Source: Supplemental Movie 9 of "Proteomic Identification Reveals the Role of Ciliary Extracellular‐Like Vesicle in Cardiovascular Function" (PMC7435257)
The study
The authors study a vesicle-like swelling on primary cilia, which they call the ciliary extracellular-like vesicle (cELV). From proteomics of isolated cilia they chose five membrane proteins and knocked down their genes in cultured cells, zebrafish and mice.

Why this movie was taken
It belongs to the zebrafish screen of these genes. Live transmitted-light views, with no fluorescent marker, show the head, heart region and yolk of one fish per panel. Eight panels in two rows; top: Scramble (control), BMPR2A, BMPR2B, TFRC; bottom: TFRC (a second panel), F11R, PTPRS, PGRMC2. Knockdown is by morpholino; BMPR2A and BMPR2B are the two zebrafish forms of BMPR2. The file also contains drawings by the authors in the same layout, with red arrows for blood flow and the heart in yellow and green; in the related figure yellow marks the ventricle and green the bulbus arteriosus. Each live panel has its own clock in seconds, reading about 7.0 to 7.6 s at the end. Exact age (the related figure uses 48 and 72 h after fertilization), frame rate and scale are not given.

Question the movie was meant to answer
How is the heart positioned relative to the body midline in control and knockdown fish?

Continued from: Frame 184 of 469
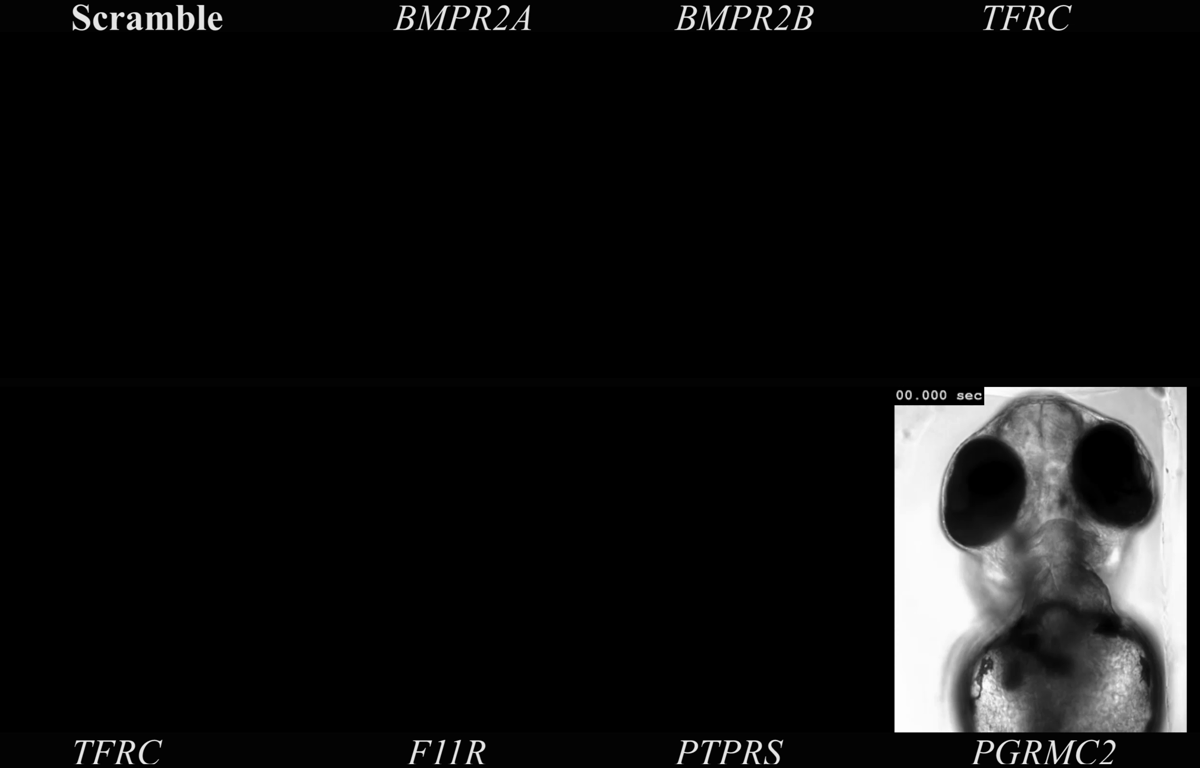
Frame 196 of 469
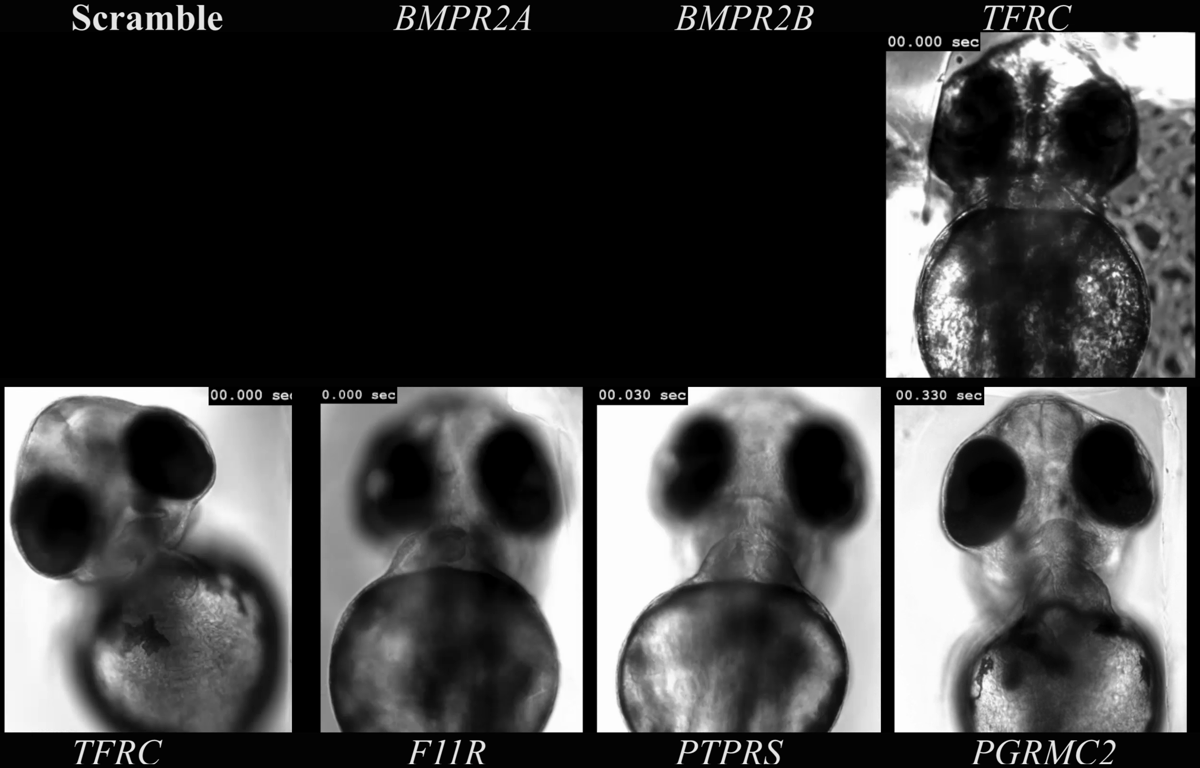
The PGRMC2-knockdown heart is beating. Within 0.33 s the rounded paler area at the front of the yolk changes its texture and a curved line, probably a chamber wall, appears across it, while the eyes stay still. A second patch, in the pericardium toward the viewer's right of the first, also changes. Two moving parts close to the midline fit two chambers rather than one, but less than a full beat is shown, so neither can be named and "middle" stays open.

Both TFRC fish, F11R and PTPRS have just entered view, all with pigmented eyes and rounded yolks, which argues against severe early arrest in any of them. In F11R, a rounded, darker structure between throat and yolk, probably a heart chamber, lies close to the midline, slightly toward the viewer's left, with paler tissue beyond it on that side. The PTPRS chambers are not yet separable. Neither "left" label is confirmed.

The lower TFRC fish has its head turned obliquely, so its midline must be drawn between its own eyes; a curved outline over the front of its yolk is probably a chamber wall. The upper one is too dark at the throat to resolve chambers, making its heart position and any pallor from iron shortage hard to judge.

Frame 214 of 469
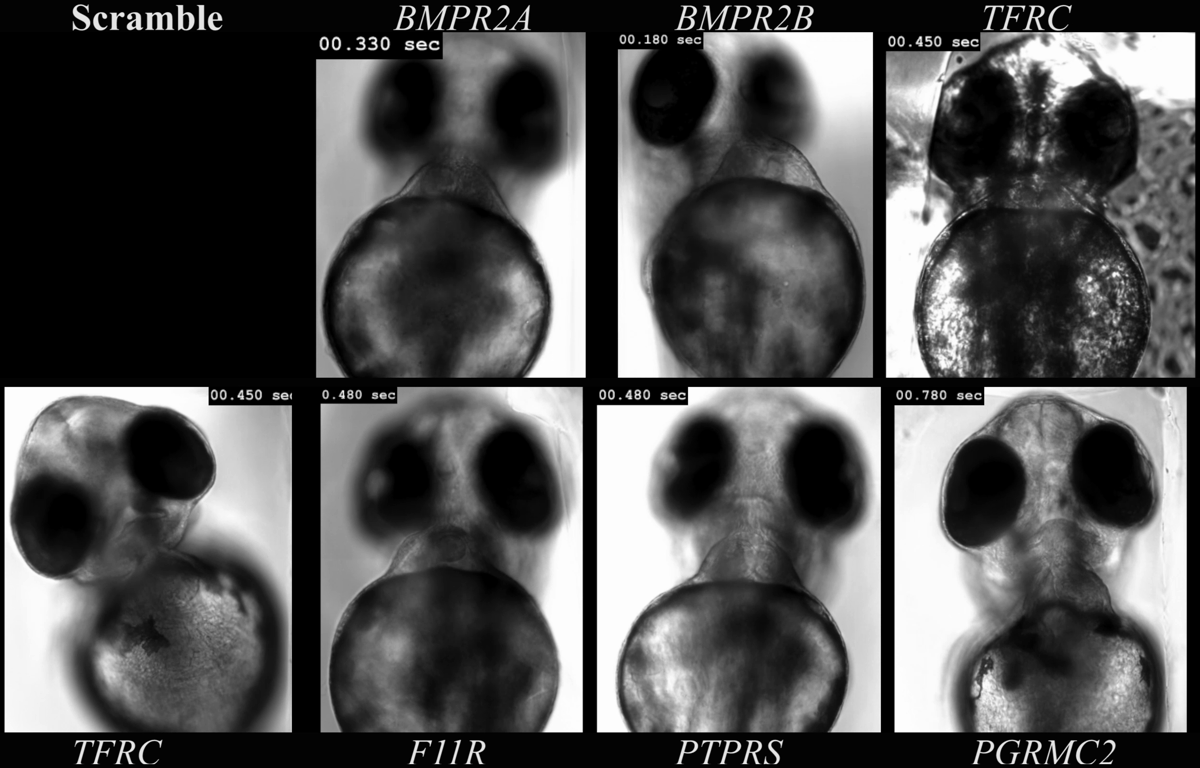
The F11R-knockdown heart completes a full beat. Its rounded chamber beside the midline widens quickly as the tissue toward the viewer's left pales, then narrows again by the end of this 0.48 s, so the first and last views look alike although a whole cycle lies between them. A fast emptying of one chamber into the other, followed by a slower squeeze of the second, is what atrium and ventricle should do; the paler lateral chamber is therefore probably the atrium and the round one the ventricle.

The lower TFRC heart also beats: the curved outline over the front of its yolk draws in and swells again once. PGRMC2 and PTPRS keep changing in the same rhythmic way.

Both BMPR2 fish are now alive, with pigmented eyes, well-formed heads and round yolks. This argues against gross dorsalization from strong BMP loss, leaving a milder sidedness effect possible. In BMPR2B, a small ring, probably the contracted round chamber, widens and blurs while the tissue lateral to it pales within 0.15 s. Here the round chamber sits toward the viewer's left of the paling one, the opposite of F11R, and the whole heart lies to the viewer's right of the eyes. One eye is sharp and the other blurred, so this fish is rolled and some of its displacement may come from that. The control heart remains unseen, leaving no reference for reversal.

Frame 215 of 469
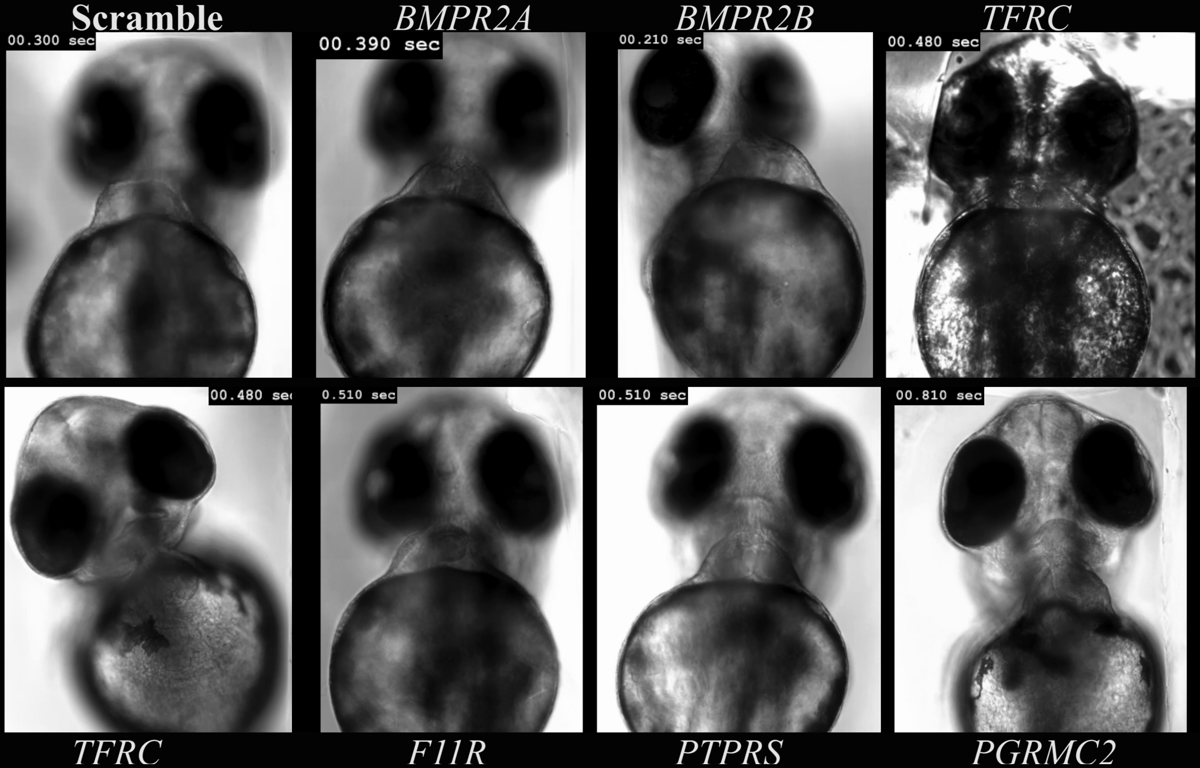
The control fish is now alive, giving the first reference for a heart with scrambled morpholino. Its eyes are pigmented and nearly level, and the thin pericardial wall bulges between throat and yolk. Inside, a darker patch lies near the middle with paler tissue on either side. This patch is probably part of a heart chamber, but one still cannot separate atrium from ventricle or show the direction of blood flow.

The pericardial bulge sits toward the viewer's left of the point between the eyes, as the "left" drawing predicts, but the yolk is shifted the same way. A slight body roll or head turn could therefore explain the offset. Chamber position within the pericardium, with contraction order, would be better evidence of looping.

The knockdown hearts show no clear change over 0.03 to 0.06 s, only a small fraction of a typical embryonic beat, so this says nothing about arrest.

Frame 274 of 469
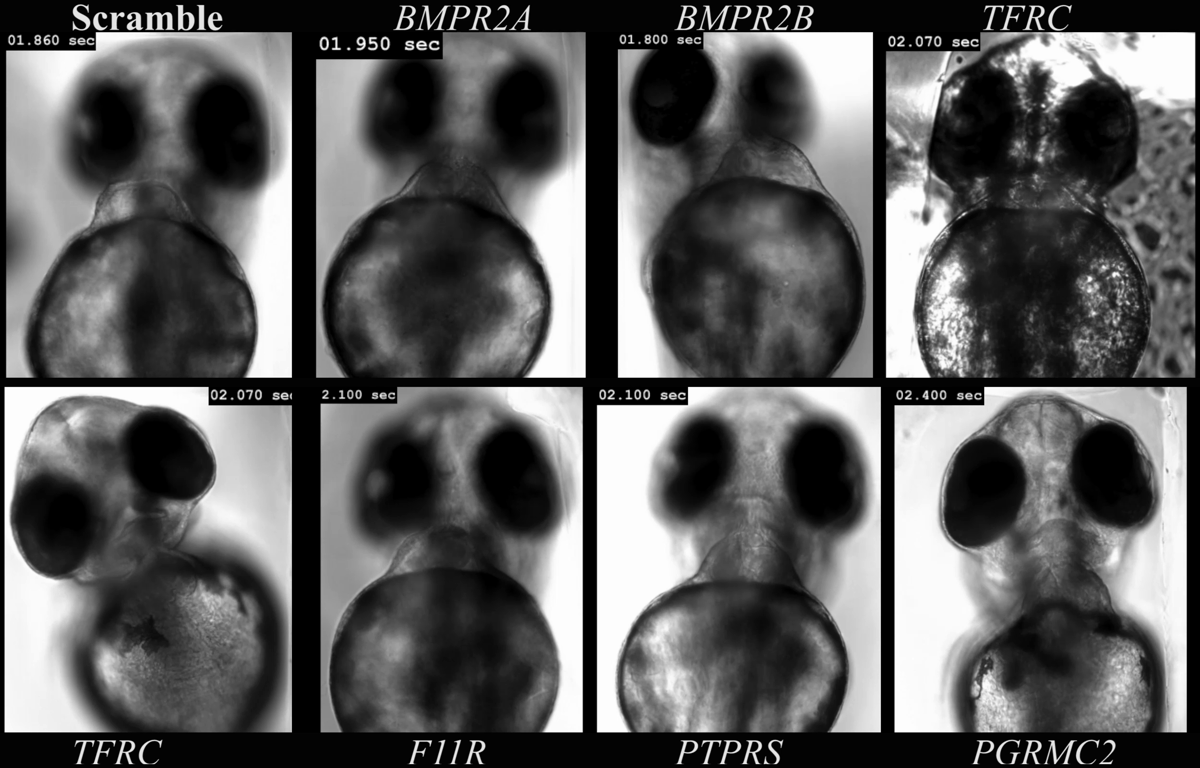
The control heart beats steadily, about two times per second, and its two chambers alternate. The chamber toward the viewer's left darkens gradually as it fills, pales abruptly as it empties, and at that moment the round chamber beside it widens before narrowing again. That order suggests a lateral atrium feeding a more medial ventricle, as proposed for F11R. The pericardial outline barely moves because one chamber fills as the other empties. F11R follows the same pattern with the same side-to-side arrangement at about 2.2 beats per second.

BMPR2B beats at about 2.3 per second with the mirror-image arrangement: its round chamber lies toward the viewer's left and the filling-and-emptying one toward the right. BMPR2A, PTPRS, PGRMC2 and both TFRC hearts are also rhythmic, at about 2.0 to 2.5 per second, so none of the knockdowns stops the heart.

The beating tissue is centred to the viewer's left of the line between the eyes in the control and F11R, by roughly 30% of the distance between the eyes, and well to the right in BMPR2B. F11R's "left" label is therefore supported as well as the control's. BMPR2B's roll can exaggerate its displacement, but a modest roll should not exchange the order of its chambers. A normal atrium lies on the fish's left, so this reading needs the viewer's left to be the fish's left.

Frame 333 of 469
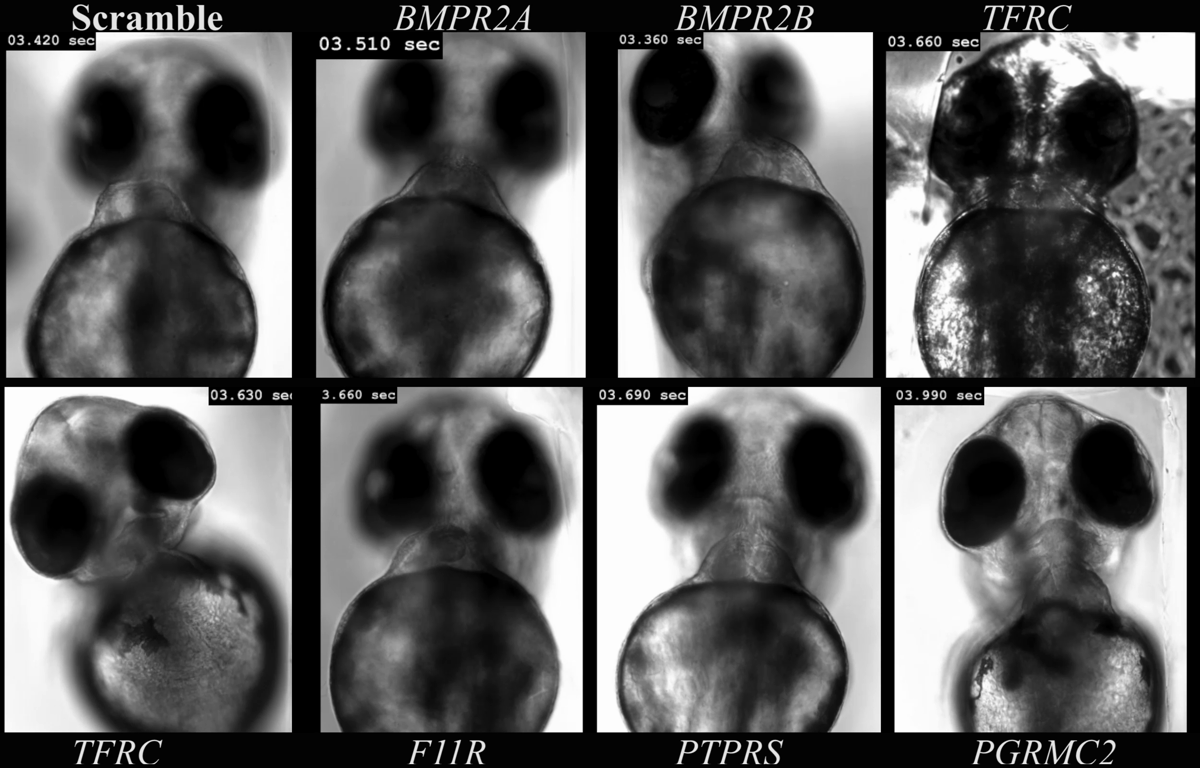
The PTPRS-knockdown heart shows its two chambers beating side by side. A smooth, darker chamber lies toward the viewer's left and a textured, rounder one toward the right. On each beat the boundary between them jumps toward the viewer's left and then slides slowly back to the right. A fast jump followed by a slow return fits a quick atrial contraction on the viewer's left that fills the ventricle, then a slower ventricular squeeze while the atrium refills. That is the control's arrangement. The beating tissue is centred almost on the line between the eyes, however, so "left" is supported here by chamber order more than by displacement.

The F11R heart goes on beating and ends this interval with its round chamber contracted near the throat and its probable atrium toward the viewer's left. Side-by-side chambers in opposite phases fit a looped heart better than a straight tube. Control and BMPR2B keep beating with their opposite arrangements and unchanged tilt. The PGRMC2 and TFRC hearts also keep their rhythm, but their chamber borders are too obscured by yolk, pigment or a turned head to read a loop direction.

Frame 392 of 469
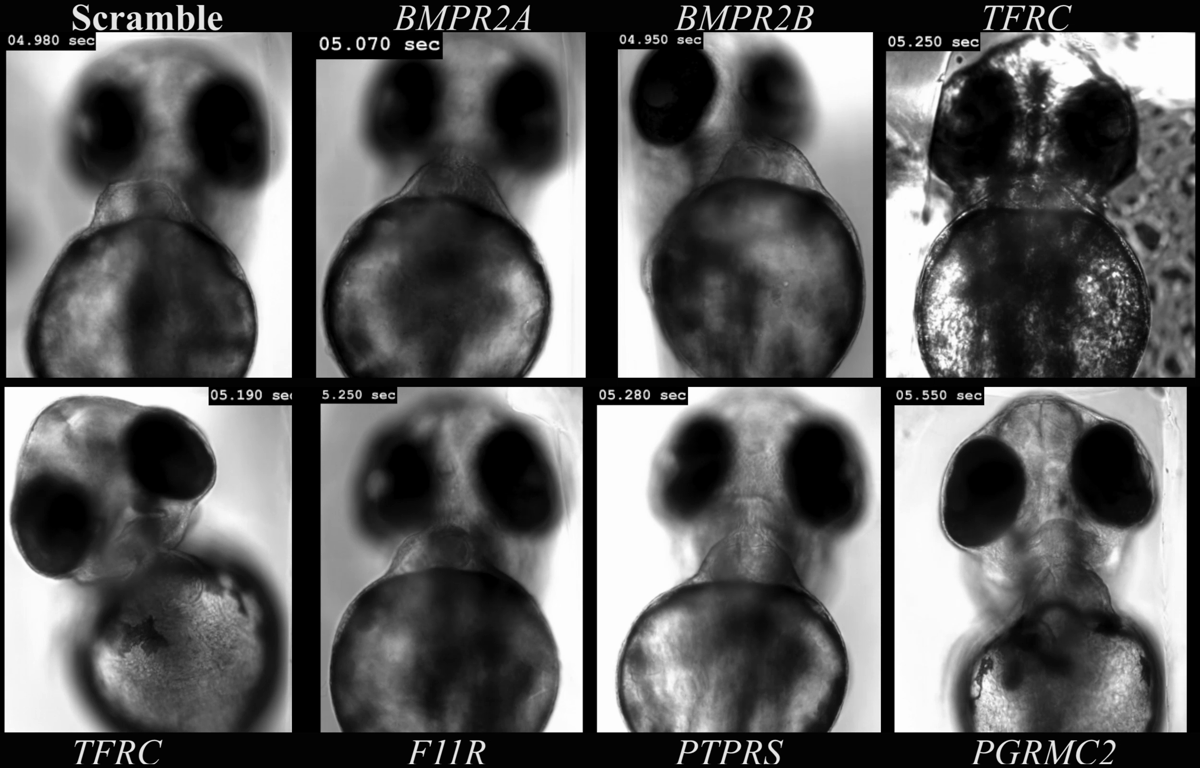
The BMPR2A-knockdown heart beats about 2.3 times per second with its chambers in the mirror image of the control. Its rounded chamber lies toward the viewer's left, with an outer wall that bulges outward and draws in again, and granular tissue, probably with red cells, lies toward the right. On each beat the boundary between them slides slowly toward the viewer's left, then snaps back to the right. If the fast movement is atrial contraction, as in the other hearts, the atrium is on the viewer's right, as in BMPR2B. The beating tissue is nevertheless centred close to the line between the eyes, slightly to the viewer's left, so the drawn "right" is supported by chamber order and not by displacement. This fish is nearly level, so body roll is a weaker explanation for its mirrored order than it is for BMPR2B's position.

The F11R heart returns from its contracted form to a broader, filled one, as a beating chamber should. The control's chamber toward the viewer's left darkens as it fills, while BMPR2B's corresponding chamber, on the opposite side, pales as it empties. PTPRS, PGRMC2 and both TFRC hearts keep beating. Fish are not aligned in time, so these phase differences between panels mean nothing by themselves.

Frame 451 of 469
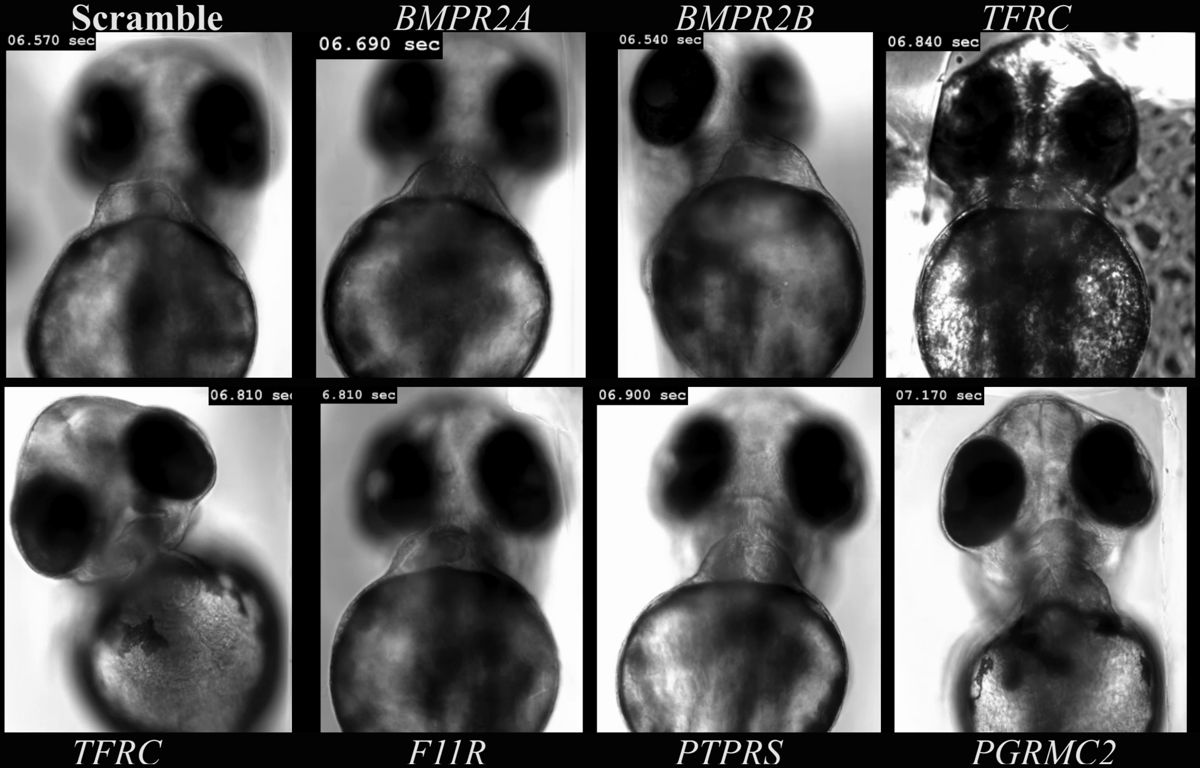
The BMPR2B heart gives the clearest view of a whole beat. Its round chamber closes down to a small, thick-edged ring while the chamber toward the viewer's right darkens and becomes granular, probably as it fills with red cells. That lateral chamber then pales within a few hundredths of a second and the ring widens and blurs as it refills. The ring returns on every beat, about every 0.43 s, and its absence at the end simply means that the round chamber has filled. This sequence fits an atrium on the viewer's right emptying into a ventricle nearer the midline, the mirror of the control, although the fish remains rolled.

The PGRMC2 heart beats at about 2.3 per second in two patches of opposite phase: one close to the midline at the front of the yolk, the other in the pericardium toward the viewer's right. Together they are centred only slightly to the right of the line between the eyes, which fits "middle" for position. The side-by-side component suggests the tube is not completely straight, but overlying yolk and pigment make that a guess.

F11R, control, PTPRS and BMPR2A continue their earlier patterns, with F11R again contracted at the end. Both TFRC hearts beat too, without a readable chamber order.

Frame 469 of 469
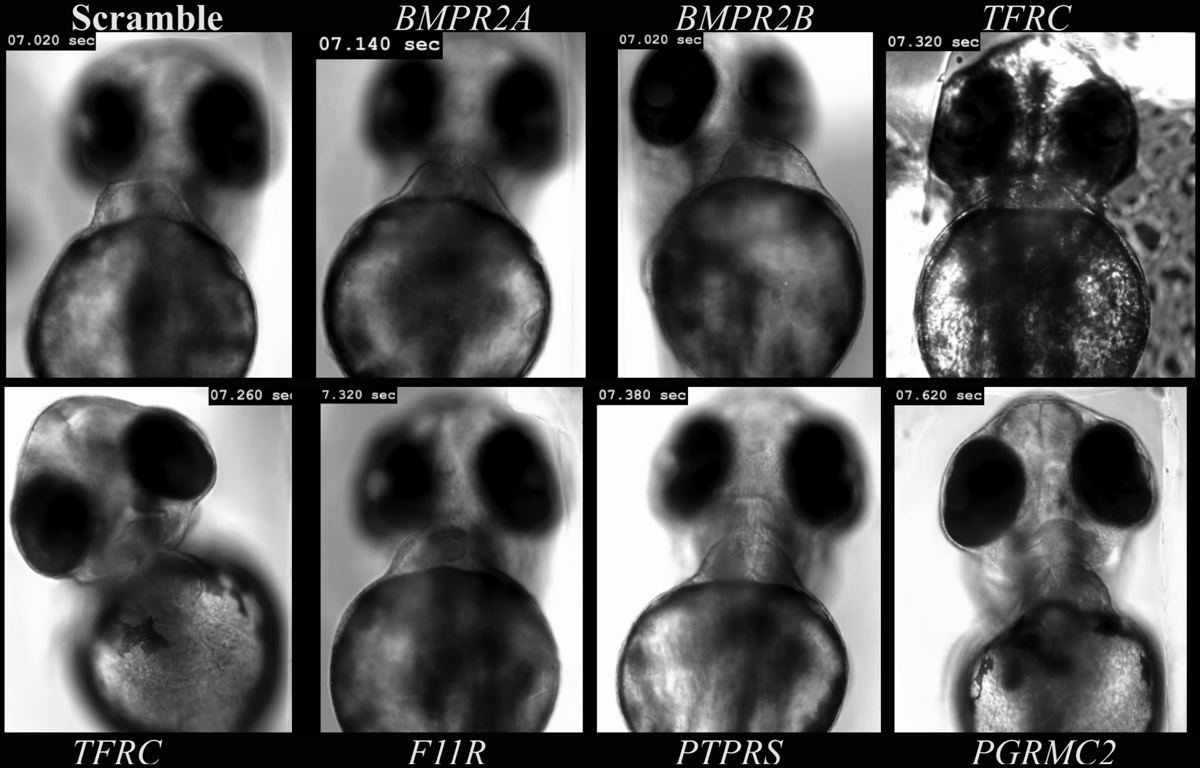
The F11R-knockdown heart completes slightly more than one beat here. Its round chamber widens and is contracted again 0.51 s later, while the eyes and yolk stay still, in line with its steady rate of about 2.2 per second. The other hearts also go through about one beat, so their similar first and last views hide a full cycle.

Both TFRC hearts are beating. The upper one flickers at about 2.5 per second across the throat, centred on the line between the eyes, so its drawn "right" is not visible as a displacement. The lower one beats at about 2.0 per second over the front of the yolk and lies close to its own head midline, as "middle" predicts, although its head is turned. In PGRMC2, fine texture drifts across the yolk on the viewer's right, probably red cells in a surface vein; flow could not be traced through any heart.

The control and F11R hearts still lie toward the viewer's left and BMPR2B toward the right, with chamber orders that match their drawings. BMPR2A and PTPRS match by chamber order although both lie near the midline. The rhythm persists in every fish, so these knockdowns affect how the heart lies more visibly than whether it beats. Chamber identities are inferred from timing, and a role for cilia remains unproven here.

